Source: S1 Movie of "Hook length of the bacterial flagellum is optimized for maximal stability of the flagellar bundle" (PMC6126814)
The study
The length of the flagellar hook, the flexible joint between motor and filament, is set by a molecular ruler protein, FliK. The authors engineered Salmonella enterica strains with shorter or longer FliK and measured how they swim.

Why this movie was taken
It gives examples of the single-cell tracking in quasi-2D (cells in LB between slide and coverslip, no chemotactic signals). Four panels, labelled by FliK length in amino acids: FliK335 (top left; short ruler, hook length partly uncontrolled), FliK405 (top right; wild type, hook about 55 nm), FliK620 (bottom left) and FliK785 (bottom right), both with longer rulers and longer hooks. The strains are probably chemotaxis-proficient (che+), but the caption does not say. Phase contrast, 10× objective, no fluorescent marker. Coloured lines are taken to be computed cell tracks; their colours are not explained. Recorded at 10 frames per second; the printed clock runs from 0.00 to 9.90 s (recorded frames 1 to 100), although the file has 279 frames. No scale bar.

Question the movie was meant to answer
Does swimming (speed, turning, shape of the paths) differ between strains with different FliK lengths, and how?

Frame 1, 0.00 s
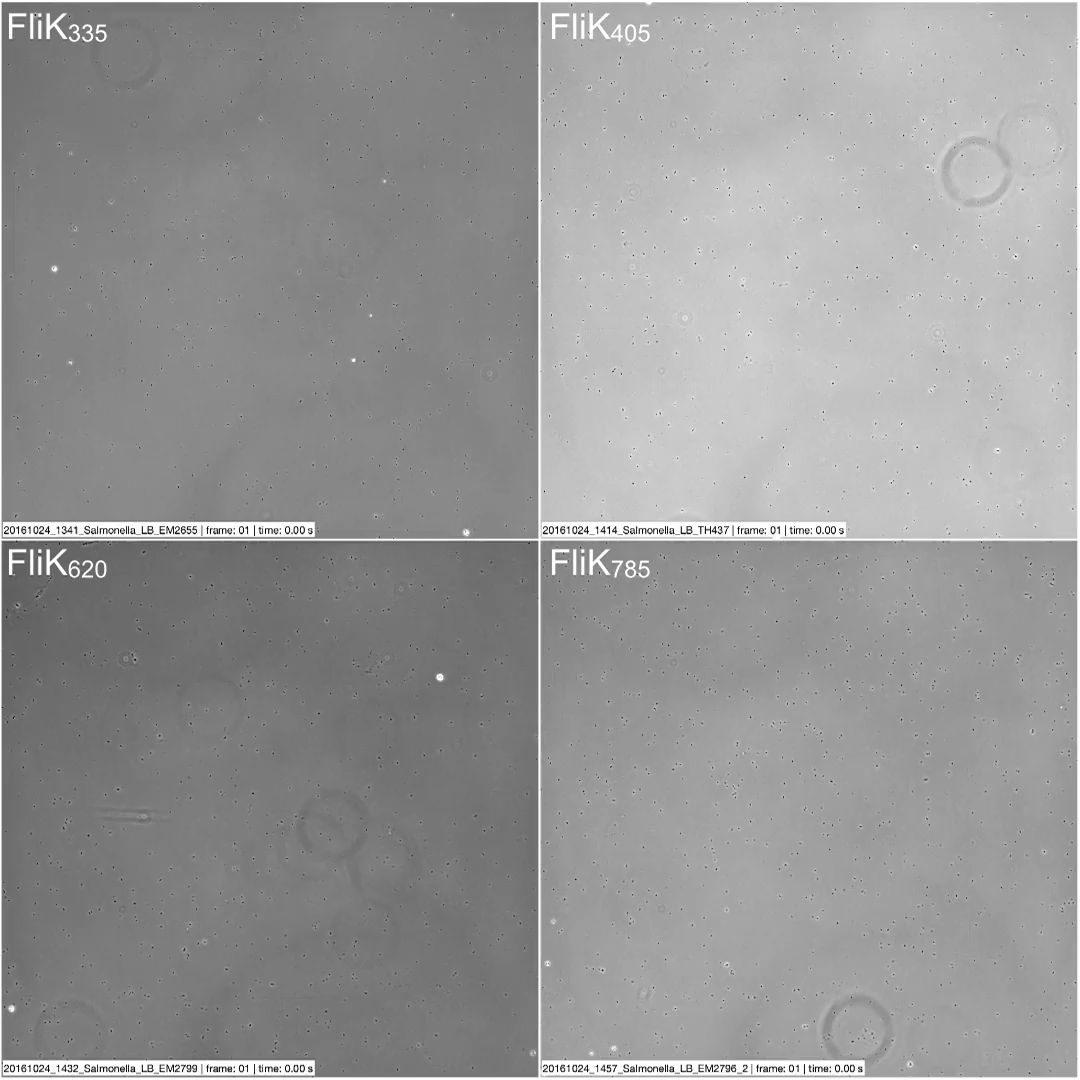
Each dark speck is a *Salmonella* cell, normally driven by several flagella spread over its body. From other work, ion-powered rotary motors in the envelope turn long helical filaments through the hook, a short curved tube of FlgE protein that acts as a universal joint. When the motors turn counterclockwise, the hooks bend so that filaments from all sides gather into one bundle and push the cell in a run; when one or more motors switch to clockwise, the bundle loosens and the cell tumbles and reorients. FliK sets the joint's length: it is exported while the hook grows and, once the hook is long enough, makes the export gate switch from hook to filament subunits. A hook that is too short might bend too little for bundling, and one that is too long might buckle or hold the bundle poorly. The four strains test whether such changes alter swimming.

At time zero, cells of all four strains lie mostly singly and dispersed through the medium, with no obvious gathering at one place; the FliK335 field looks the sparsest, which probably reflects loading or focus. Hooks and filaments are far too fine to see here, and no tracks are drawn yet, so one frame cannot tell swimmers from drifting or stuck cells.

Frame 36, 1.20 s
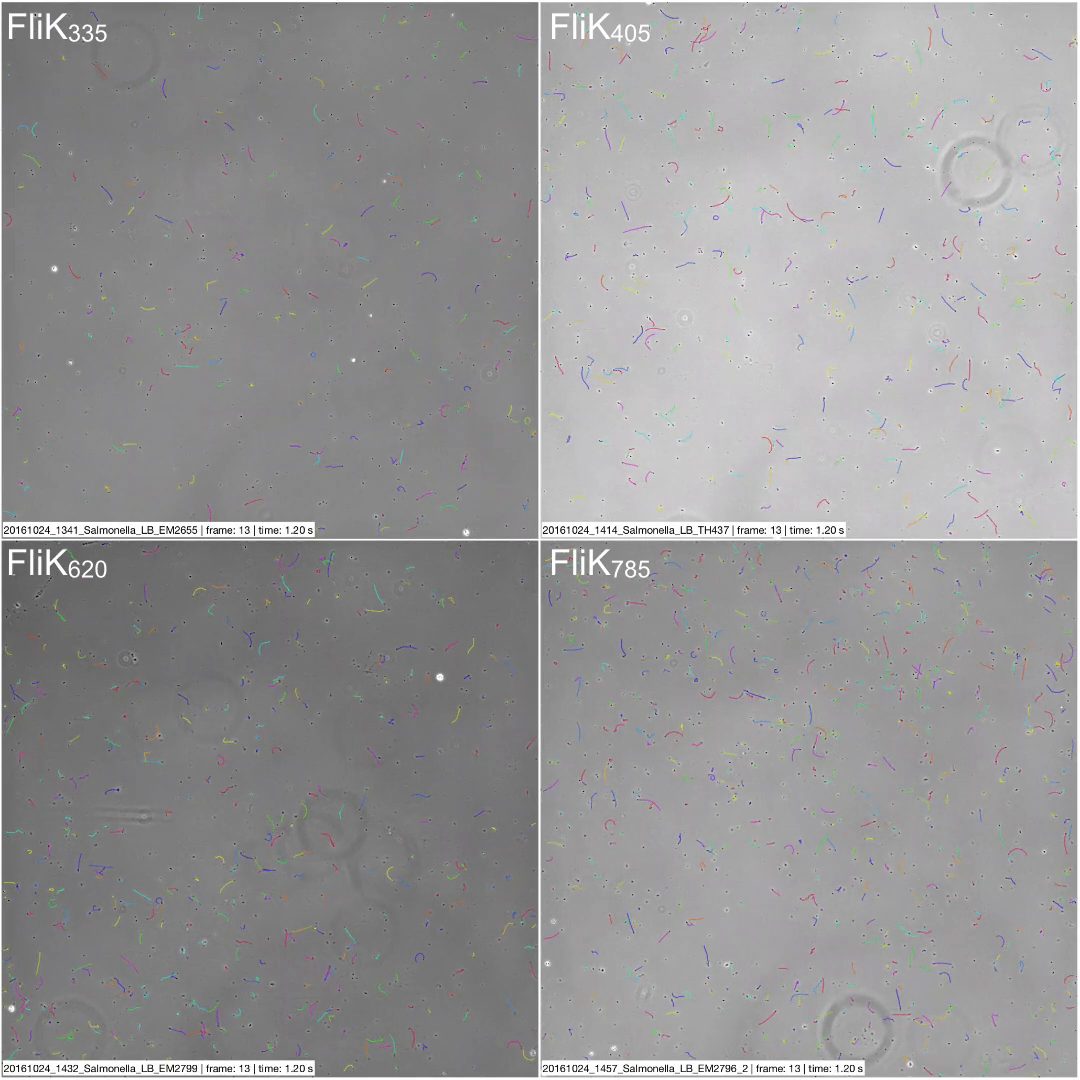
Cells of all four strains are swimming, so flagellar motors, hooks and filaments propel at least part of each population, even with the short FliK335 ruler and the very long FliK785 one. Tracks lengthen steadily over the 1.2 s, many reaching several cell lengths. Neighbouring cells head in unrelated directions, which rules out a shared flow, and such persistent paths are too long for Brownian jiggling.

Every panel mixes nearly straight paths, smooth arcs or small loops, and sharp kinks. Straight paths fit runs driven by a bundle; kinks are probably tumbles. Arcs may come from swimming close to the glass, where counter-rotating body and bundle make cells circle, or from a poorly formed bundle. Other cells have little or no track: they may be stuck, unpowered or simply rejected by the tracker.

FliK335 has the fewest tracks but also the fewest cells. Among cells that swim, wild type already moves fastest: its median speed is about 20 to 30% above that of the other three strains. Short or long hooks may therefore give less thrust, although one field per strain cannot exclude a difference between samples.

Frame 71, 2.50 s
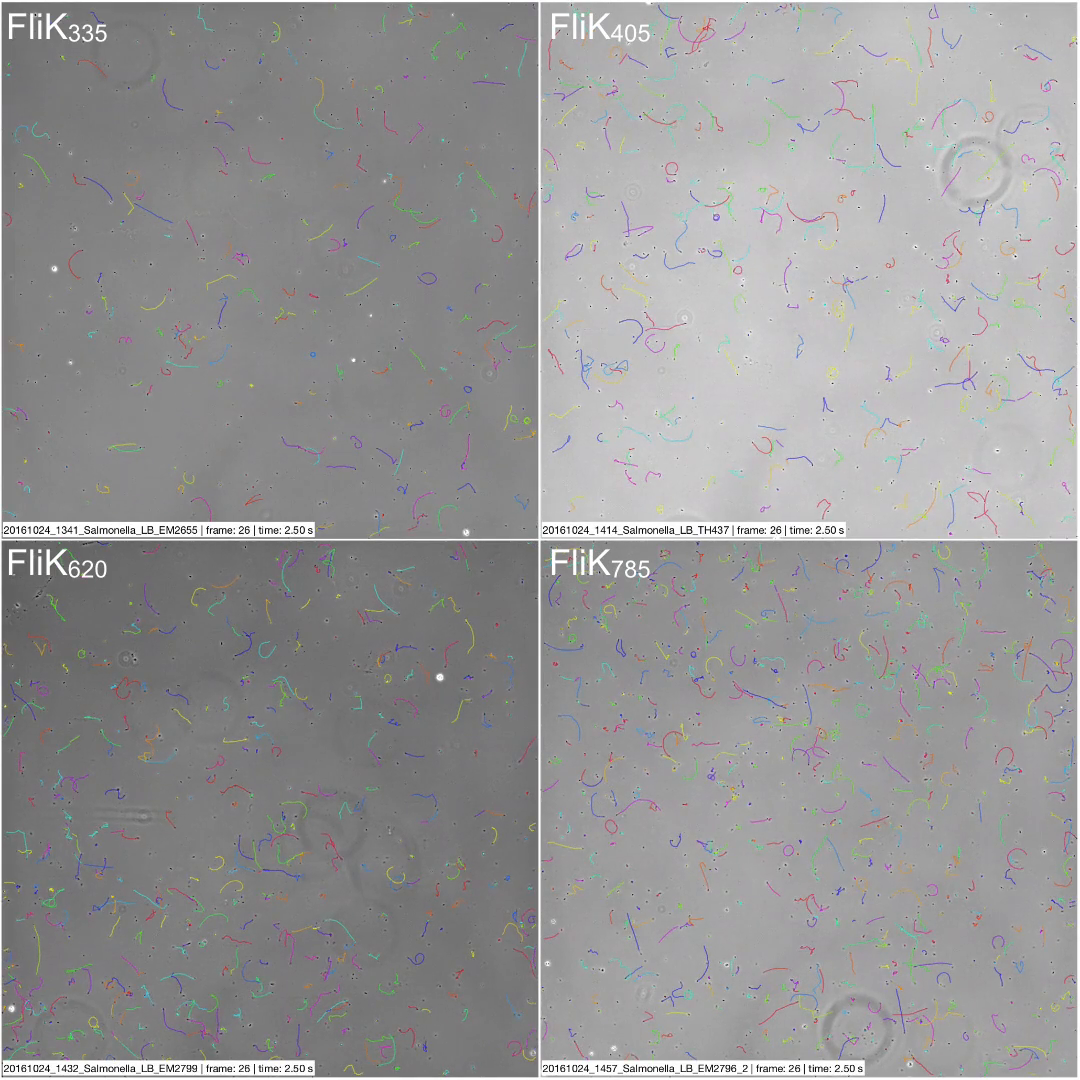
Cells of all four strains keep swimming and turning: many paths have roughly doubled in length over these 1.3 s, so the motors sustain thrust at every hook length shown. In *E. coli*, free-swimming runs last about a second (PMC8390861), so many of these swimmers may by now have tumbled at least once. That fits the added kinks and zigzags, where probably one or more motors reversed, the bundle loosened and the cell set off at a new angle.

Several cells in each strain have bent their paths into open or nearly closed loops. Such steady curving suits swimming beside the glass better than discrete tumbles. Loops in wild type too mean that curving alone does not show a faulty hook.

Some paths have barely grown, perhaps because those cells left focus or stopped. FliK785 shows many arcs, but also many cells. FliK335 cells still make some long, smooth runs, so a short ruler does not abolish propulsion. Wild-type swimmers remain the fastest, by roughly 10 to 15% over FliK335 and FliK620 and by about a third over FliK785; no difference in turning is secure.

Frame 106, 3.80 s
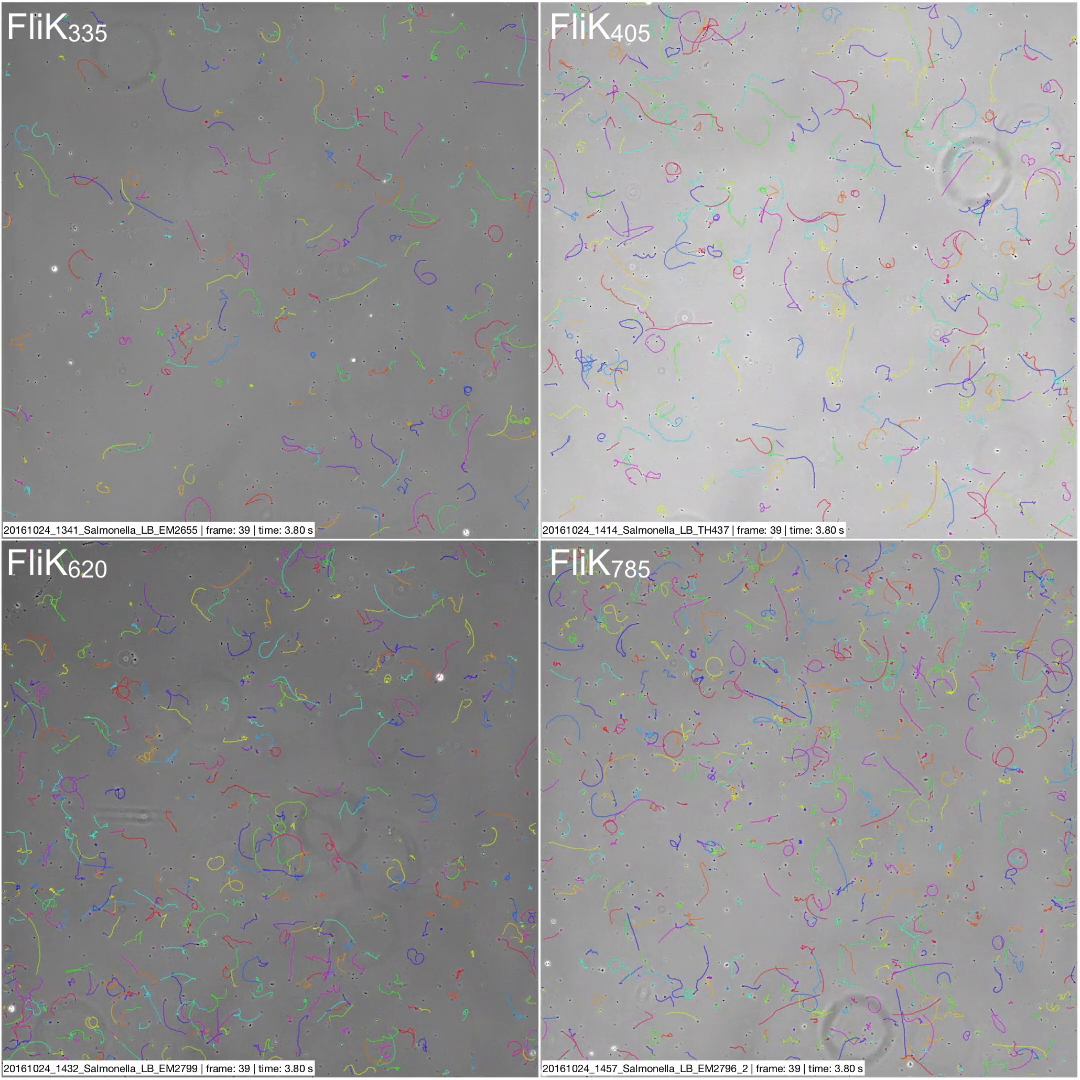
Cells in all four strains keep swimming, and some now hold a steady turn long enough to close a circle. In FliK785, several arcs that were open 1.3 s ago are now full or nearly full rings without an obvious kink. Such cells probably kept a working bundle turning counterclockwise throughout, so even very long hooks can carry steady thrust for about a second or more. FliK335 and wild-type cells also close loops, which again favours swimming beside the glass. In *E. coli*, a nearby surface also suppresses tumbling (PMC5082759), so these circlers may have tumbled little.

One FliK785 cell behaves differently: after a hairpin turn near 1.3 s it has swum back beside its own path and on along a smooth arc. It probably reversed its thrust rather than picking a random new heading.

Other cells, clearly in wild type and FliK620, extend jagged paths with new sharp turns, probably from motor reversals, although an unstable bundle could look similar.

Many older paths have not grown while new ones have appeared, so finished tracks probably stay drawn. Line density therefore reflects cell number and time as well as motility, and FliK785's abundant loops do not yet prove more curving per cell.

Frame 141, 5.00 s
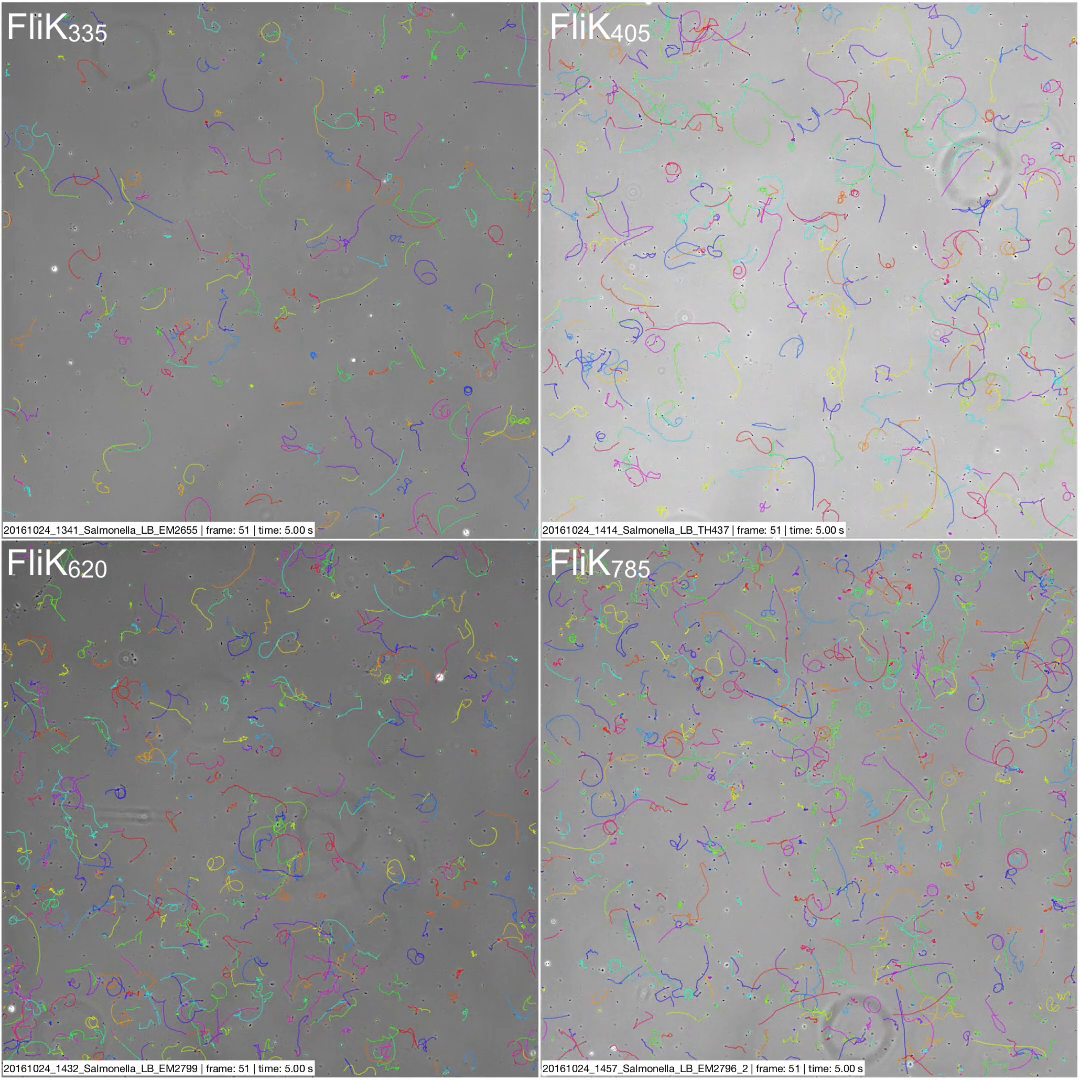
Swimmers of all four strains keep up thrust, and some now show how stable their turning is. In FliK335, one cell adds another turn to a chain of small loops, and another bends its long arc back into an open hook. Several FliK785 cells retrace or add to rings. Repeated turns without obvious kinks suggest bundles that stay driven for more than one circuit, again best explained by swimming beside the glass.

The FliK785 cell that turned back earlier makes a second hairpin near 4.1 s and returns along almost the same arc. Such back-and-forth swimming is known from curly-filament mutants, including *Salmonella*, that reverse without tumbling (PMC7522084), so its motors probably reversed while its filaments kept pushing together.

A FliK620 cell that had closed one loop now bends the other way, drawing an S with its second lobe still open. Because a counterclockwise bundle at one glass wall circles with a fixed handedness, this cell perhaps crossed to the opposite wall or switched motors; depth and rotation cannot be seen here.

Wild-type and FliK620 cells also extend irregular, kinked paths. Many other paths have not changed, supporting the idea that finished tracks stay drawn. Curved, straight and kinked swimming still overlaps across strains, so any effect of hook length needs per-cell statistics.

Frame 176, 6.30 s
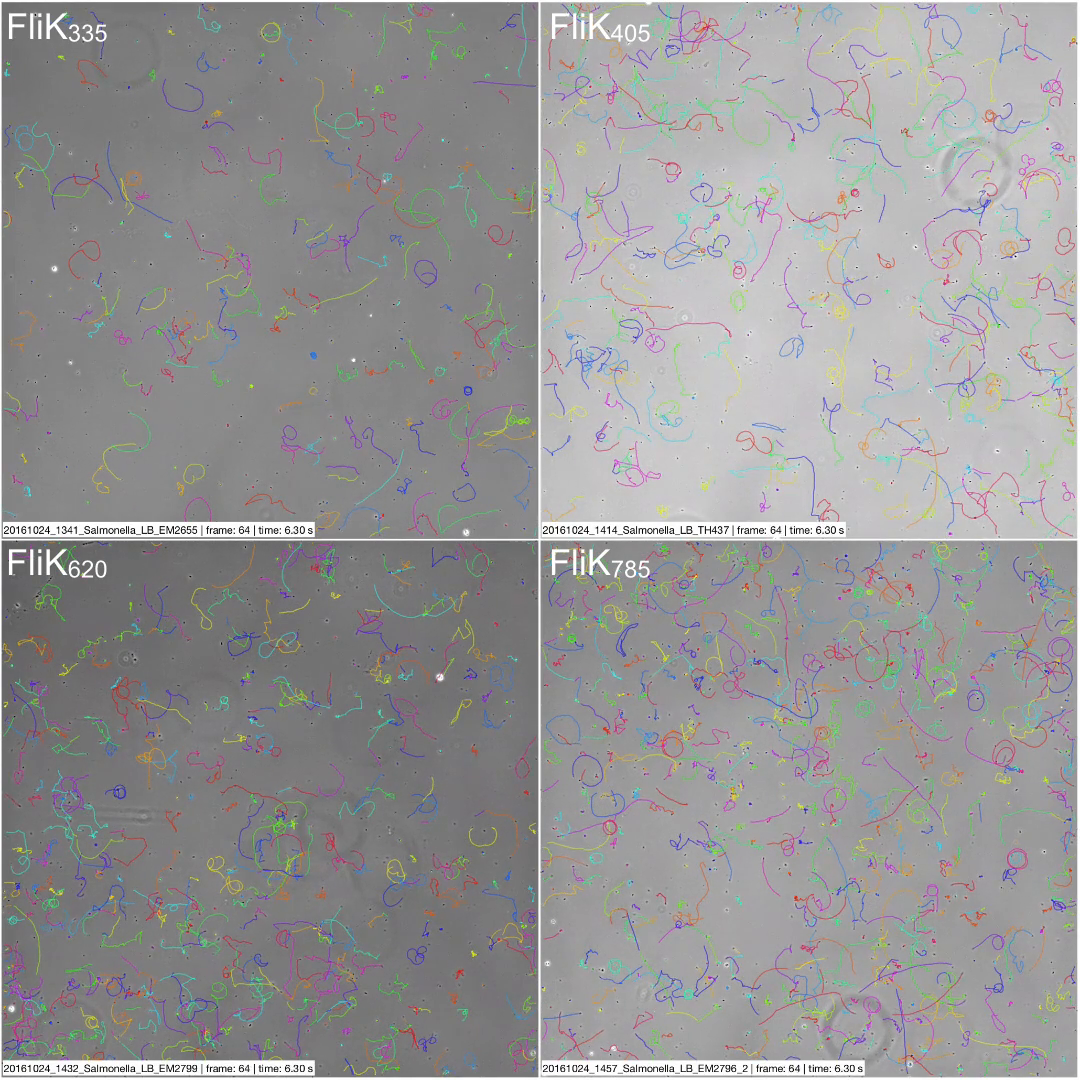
Cells of all four strains keep swimming, and more of the wall-side swimmers turn for a full circuit or longer. In FliK785, new rings close and several older ones are retraced at nearly the same radius, so those cells probably kept a similar distance from the glass while the bundle held a steady torque. In FliK335 a wide arc bends about three-quarters of the way to a ring, still open, and wild-type cells add loops.

Ring closure also needs an interval without a tumble. FliK785's smooth rings could therefore mean fewer reversals or tumbles that reorient the cell less, rather than tighter curving, but its many cells could produce the same impression.

One FliK620 cell turns a simple loop into a cluster of overlapping lobes. Its turning persists while its centre shifts, perhaps through brief bundle disturbances. A FliK620 cell that drew an S also bends its second lobe back, making a rough figure-of-eight with opposite turns in its two halves. Nearby, other FliK620 cells extend irregular, kinked paths, as do some wild-type cells, so a longer hook does not produce one uniform pattern of swimming.

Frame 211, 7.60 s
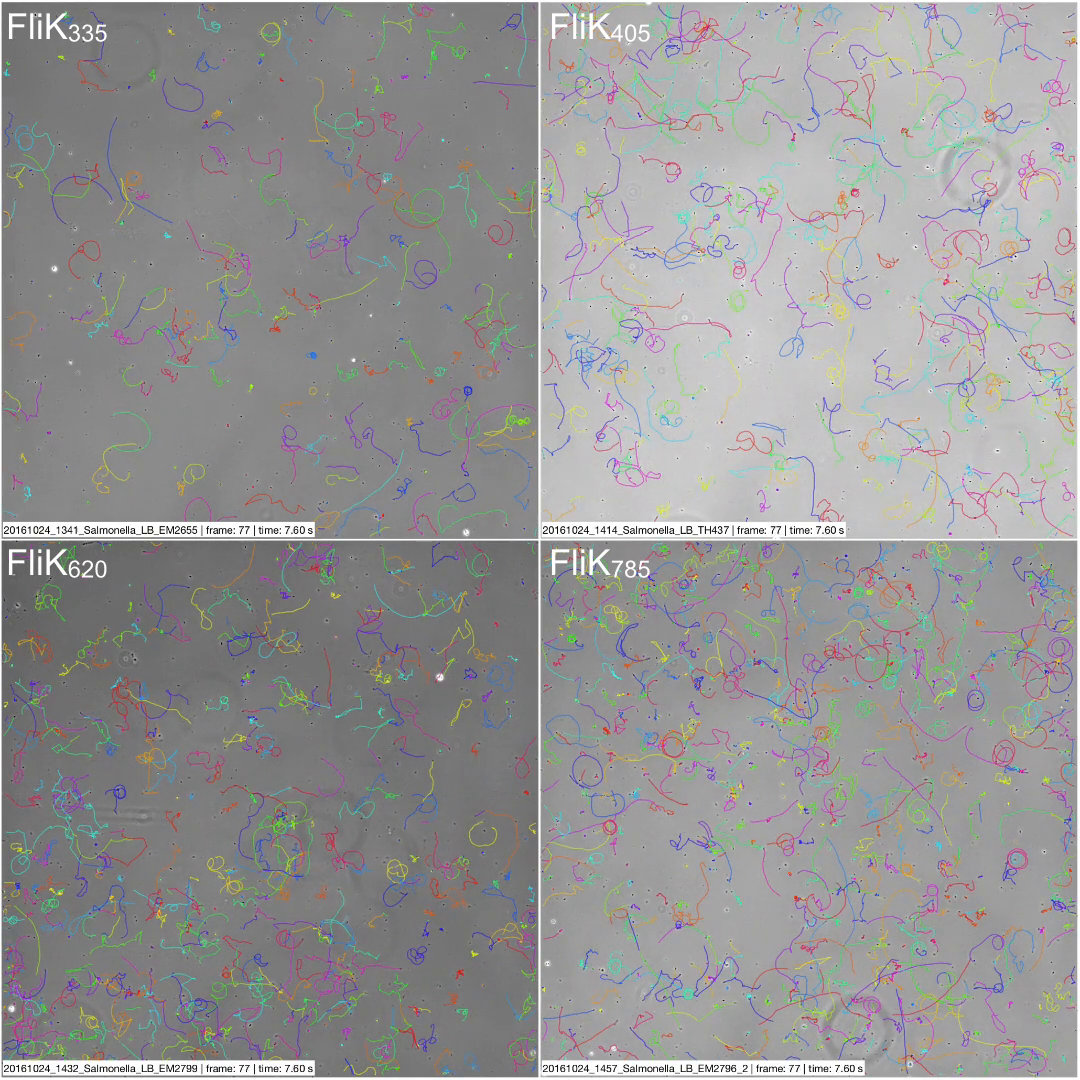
Cells of all four strains keep their motors driving, and the swimming styles seen earlier continue. Some FliK785 rings gain another, nearly overlapping lap, strengthening the case for steady bundles beside the glass. A FliK335 cell also closes its wide ring, so neither the shortest nor the longest ruler prevents sustained circling.

In FliK620, one cell adds lobes to a compact rosette: its thrust persists, but its circle keeps shifting, probably through small reorientations or changing distance from the wall. Nearby, another cell makes a fresh, nearly straight run, so longer hooks can still support a bundle that pushes along the body axis. Wild-type cells likewise add both long runs and loops, and some of their tight rings also drift as they gain laps, so a shifting circle is not peculiar to long hooks.

This spread within each strain probably reflects wall distance, motor switching, and cell-to-cell differences in flagella, alongside any hook effect. Smooth rings remain most conspicuous in FliK785, but cell density still prevents a firm comparison by eye.

